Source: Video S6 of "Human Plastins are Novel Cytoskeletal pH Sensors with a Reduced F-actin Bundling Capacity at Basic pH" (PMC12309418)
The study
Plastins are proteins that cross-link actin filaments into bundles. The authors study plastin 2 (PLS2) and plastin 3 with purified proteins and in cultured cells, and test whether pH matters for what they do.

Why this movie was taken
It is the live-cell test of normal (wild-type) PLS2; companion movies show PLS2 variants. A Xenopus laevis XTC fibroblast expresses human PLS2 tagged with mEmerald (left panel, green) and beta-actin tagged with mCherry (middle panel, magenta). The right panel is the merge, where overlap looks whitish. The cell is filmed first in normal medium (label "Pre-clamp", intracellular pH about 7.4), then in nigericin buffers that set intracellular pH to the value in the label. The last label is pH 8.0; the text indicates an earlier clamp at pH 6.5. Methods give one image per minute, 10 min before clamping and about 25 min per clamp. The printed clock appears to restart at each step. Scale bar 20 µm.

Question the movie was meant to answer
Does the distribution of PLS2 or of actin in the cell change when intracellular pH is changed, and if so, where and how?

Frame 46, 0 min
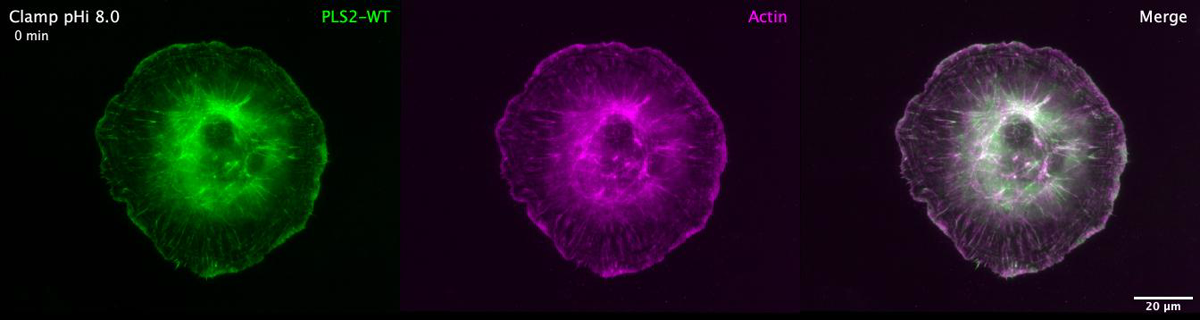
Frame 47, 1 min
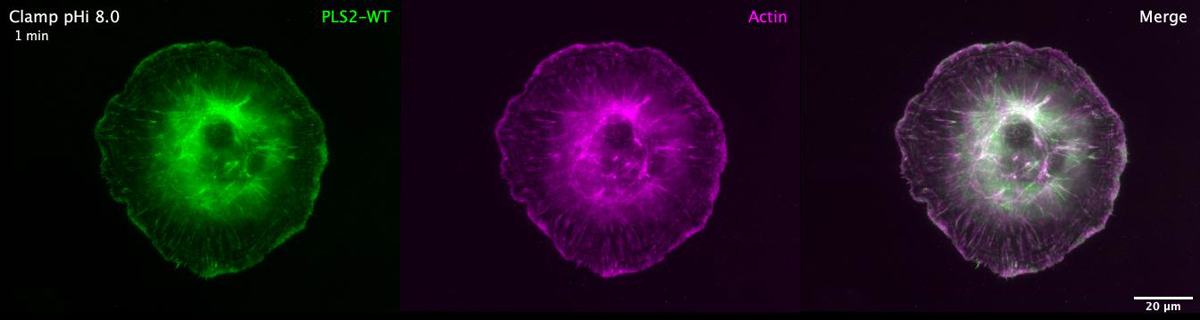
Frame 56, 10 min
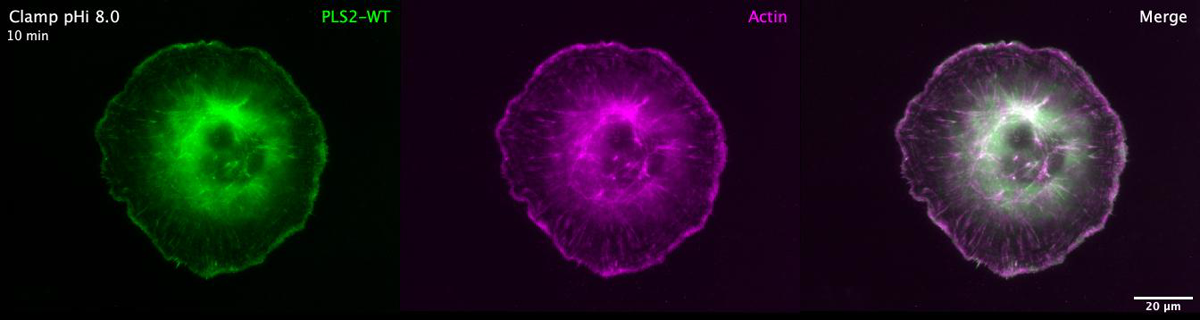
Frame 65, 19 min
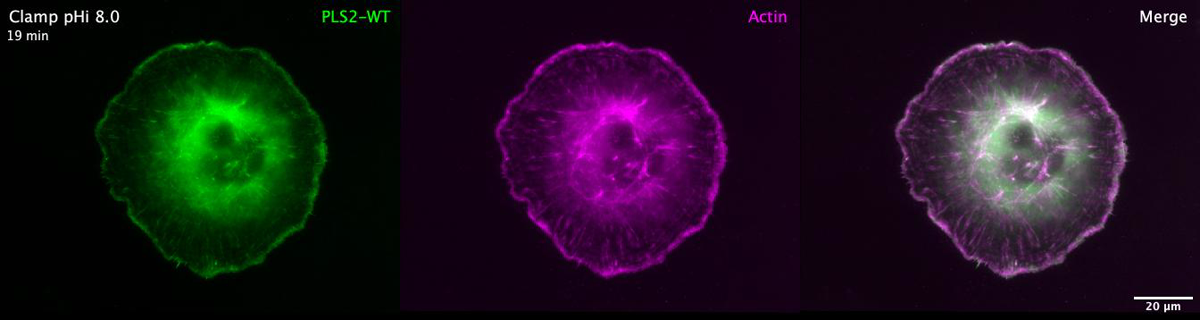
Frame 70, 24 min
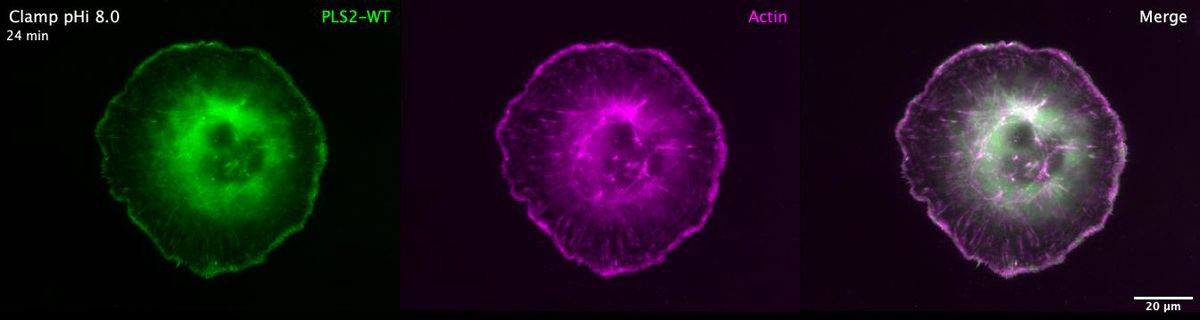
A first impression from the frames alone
PLS2 leaves rim and inner bundles on different time courses at pH 8.0, with opposite trends later. Seen: most rim loss of PLS2 is present by the first pH 8.0 frame, and the rim then regains a little as a thin smooth band. Over the same minutes the bundles, fan and strand keep losing PLS2 while their actin stays sharp. Known: PLS2 exchanges within seconds on actin in other cells (PMC2821400), so minutes-long loss is too slow for simple unbinding. Inference: a slow step acts on bundles, such as gradual change in bundle packing, replacement of PLS2 by another crosslinker, a slow pH change, or cooperative loss of doubly bound PLS2. Since rim actin also grows, the small rim regain need not mean tighter binding.

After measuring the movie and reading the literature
Crosslinker leaves actin slowly at high pH
In one cell made alkaline, the actin crosslinker plastin 2 came off actin bundles quickly and then over many minutes, while the small recovery seen at the cell edge came with a larger gain of actin there, so plastin per unit of edge actin did not recover.

What cannot be tested comes first: no pH sensor, photobleaching, second crosslinker or second wild-type cell was filmed, so the cause of any slow phase is open. All counts are single cells.

The reader claimed that after the switch to pH 8.0 the rim loses plastin 2 (PLS2) at once and then regains a little, while inner bundles keep losing it with sharp actin. The bundle part is real. In pixels that stay bright in actin, outer-bundle actin is constant while PLS2 per actin falls from 0.61 to 0.30, with a time constant near 8 min. A fast drop then slow loss appears in 2 of 2 pH-sensitive cells. Total green changes by 1.6%, so bleaching is not the cause.

The rim regain is real but small in raw signal: 11 of 12 sectors are brighter at frame 70 than at frame 50, though a coarser profile is flat. Rim actin rises more (101 to 126), and PLS2 per actin keeps falling. So binding does not run in opposite directions. In S5D, where rim actin does not grow, 0 of 12 sectors regain.

Do time courses differ? In the wild-type cell more of the rim loss than the outer-bundle loss precedes the first image (0.69 against 0.54), at 3 of 3 filter scales; in S5D this difference is not distinguishable from zero. Late time constants of rim and outer bundles agree. Inner structures are slower than the rim in the wild type (3 of 3 scales) and in S5D (2 of 3), but they lie in bright diffuse signal.

Several results weaken my own reading of one shared process. The rim ratio was already falling at pH 6.5 nearly as fast as later (-0.0071 against -0.0090 per min), so its decline is not clearly a pH 8.0 effect. Stable S5D outer bundles give 6.3 min against 3.1 at the rim. H207Y, described as pH-insensitive, also declines, and H207K falls modestly by one measure but not in stable bundles. Blur changes across the unfilmed gap.

Published L-plastin exchange takes seconds, so something slower than simple unbinding may limit the loss; slow settling of pH remains the plain, untested candidate. The source paper reports the loss and displays it in the Figure S5 kymographs, without rates or rim ratios in the passages read. A related edge-to-adhesion shift of plastin 3 in these cells is known after calcium removal. What is left is an unquantified detail of a reported result.

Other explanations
1. Structure-specific slow step (packing, replacement, cooperative loss). For: WT early share differs; inner slower as above; S5D stable outer tau longer. Against: outer tau equals rim tau at 3 of 3 scales in both cells by the mask-free measure; the inner region lies in thick, bright, diffuse signal. About 0.3.
2. Slow pH settling: untested. Total mEmerald is flat, but mEmerald hardly reports pH above 7 (established knowledge). Counted within the shared driver.
3. Bleaching: rejected (total green -1.6%).
4. Focus or blur: actin sharpness drops 0.049 -> 0.040 at the gap, then 0.036-0.040. May inflate the early drop and early shares, not the later fall. About 0.1 for the slow phase.
5. pH-insensitive drift in buffer: H207Y falls by a quarter; H207K mask-free ratios also fall 8-14%, while its stable bundles do not. A minor share is likely (0.2 for a material share).
6. Simple unbinding: reported Vero L-plastin rates 0.616/s and 0.03/s are far faster; not measured here.

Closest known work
Nearest: PMC12309418 (source, opened): same loss from actin at pH 8.0, same kymograph; left as new are only the rates and the rim PLS2/actin ratio. 
PMC7244493 (opened in passages): plastin 3 in XTC cells shifts from leading edge to focal adhesions over minutes after EGTA, with kymographs, n = 10 cells; a precedent for edge and bundles behaving differently in the same cell type; differs in isoform, trigger and direction. 
PMC2821400 (opened): seconds-scale L-plastin exchange in Vero focal adhesions; no pH change. 
PMC10949937 (abstract listing only): fascin bundling slows cofilin attack; conceptual only.

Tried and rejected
Rim excess over a 12-18 px baseline (6.3 -> 12.9): misleading in WT because the baseline falls, unstable in H207K and H207Y. Integrated rim ratio gives a longer, less certain WT tau (14.7 +- 4.2 min) than the regression slope (7.7). Fixed pH 6.5 masks: actin decays in them as bundles move, so stable pixels and mask-free regression were used. Repeated at three filter scales. Stable-pixel and mask-free results disagree for H207K, and for S5D outer tau. mEmerald as pH gauge: uninformative above pH 7. Clamp-time and crosslinker-kinetics searches: nothing decisive.

